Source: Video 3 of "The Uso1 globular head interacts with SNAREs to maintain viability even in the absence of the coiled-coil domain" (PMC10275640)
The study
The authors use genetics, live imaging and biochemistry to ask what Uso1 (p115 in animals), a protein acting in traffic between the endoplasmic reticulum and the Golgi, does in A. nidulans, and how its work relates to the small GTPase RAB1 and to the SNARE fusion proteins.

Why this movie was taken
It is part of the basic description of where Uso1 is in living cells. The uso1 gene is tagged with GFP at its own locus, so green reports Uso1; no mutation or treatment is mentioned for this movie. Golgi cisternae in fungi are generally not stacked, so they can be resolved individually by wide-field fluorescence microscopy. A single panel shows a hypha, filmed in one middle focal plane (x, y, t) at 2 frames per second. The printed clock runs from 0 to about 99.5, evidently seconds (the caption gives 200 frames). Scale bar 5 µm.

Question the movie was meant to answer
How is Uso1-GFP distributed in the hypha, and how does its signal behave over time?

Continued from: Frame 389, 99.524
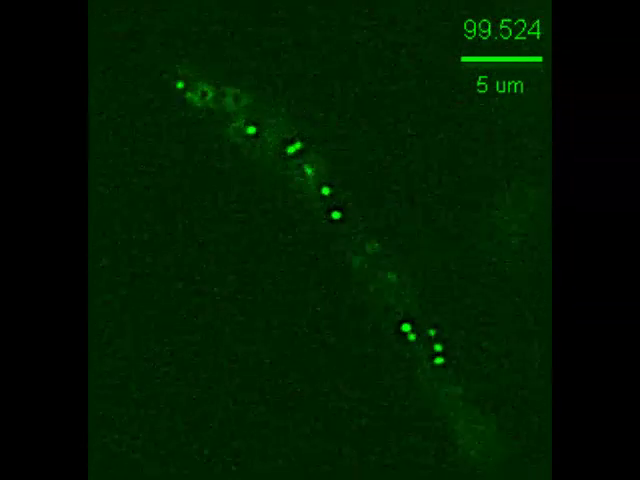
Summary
Uso1 is known from other systems to tether ER-derived vesicles at the early Golgi, with RAB1, before SNAREs fuse them. Here endogenous Uso1-GFP marks thirty to forty separate puncta at 0 s, densest toward the presumed apex, over a weak haze. They are probably early Golgi cisternae, unstacked as expected in this fungus. Most wander locally and keep their Uso1 for seconds to tens of seconds; the longest secure examples last about 30 s (behind the gap, roughly 55–84 s, and at the back of the front group from about 68 s to the end). A few make fast runs above 1 µm/s: apexward at 4–5 s, about 3.3 µm apexward at 15.5–18 s, and in both directions at 25–26 s. Neighbours touch and part repeatedly, as after the curved band at 33.5 s, and no fusion is proven. Many puncta blur and resharpen, which fits movement through the single focal plane; a few fade while staying compact, which could be Uso1 release. By 99.5 s only about a dozen bright, sharp puncta remain, with rings near the tip. The hypha's overall signal has fallen by about half, so bleaching probably adds to loss of focus, and this decline does not show Uso1 release.

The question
The movie answers the distribution clearly and the behaviour over time only partly. Uso1 sits on numerous discrete, polarised puncta rather than being mainly diffuse, as 0, 9.5, 33.5 and 57.5 s show. These puncta are lasting but mobile: local wandering, brief runs, and contacts that can reverse (33.5–38 s). Individual puncta also appear and disappear, and one plane cannot cleanly separate Uso1 binding and release from movement in depth; the round trip at 38–44.5 s and the rings at 99.5 s show how strongly focus matters. A companion movie of the same study follows one cisterna that gains Uso1, keeps it for about 38 s and loses it within about 2 s, so residence of tens of seconds with a quick end is plausible here too. With a single label the Golgi identity is inferred, not shown; companion two-colour movies show Uso1 separate from the late Golgi marker Sec7 and, as captioned, little colocalised with the ER exit site protein Sec13, which fits an early Golgi location.

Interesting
1. Some cisternae stay within about 0.2–0.3 µm for seconds to tens of seconds while neighbours roam (44.5–51 s, 80–99.5 s), and a few run at over 1 µm/s (15.5–18 s). Anchorage may be set individually, perhaps by links to the ER, and runs by motors. The difference in mobility is fairly certain, the causes a guess. Co-imaging a COPII marker, and depolymerising actin or microtubules, would test them.

2. Paired cisternae stay in contact for seconds and usually part again (69.5–80 s), but one pair that becomes a single spot at 67.5 s keeps nearly all of its combined signal. Membranes may be tethered without fusing, may sometimes fuse, or may merely overlap. I am moderately sure that contact is common, and unsure that the membranes touch. Fast 3D super-resolution imaging, with two differently coloured Golgi membrane proteins followed through contacts, could distinguish these.

3. Puncta disappear in two ways. One spreads into a hollow patch, keeps its total signal and returns (39.5–44 s), as defocus should; others fade almost in place while staying compact (40–42 s, 93–98.5 s), as release of Uso1 might look. That the two differ is fairly clear; that compact fading is release is a guess of moderate confidence. Fast z-stacks with a second early Golgi marker would test it; photobleaching single puncta would measure Uso1 exchange.

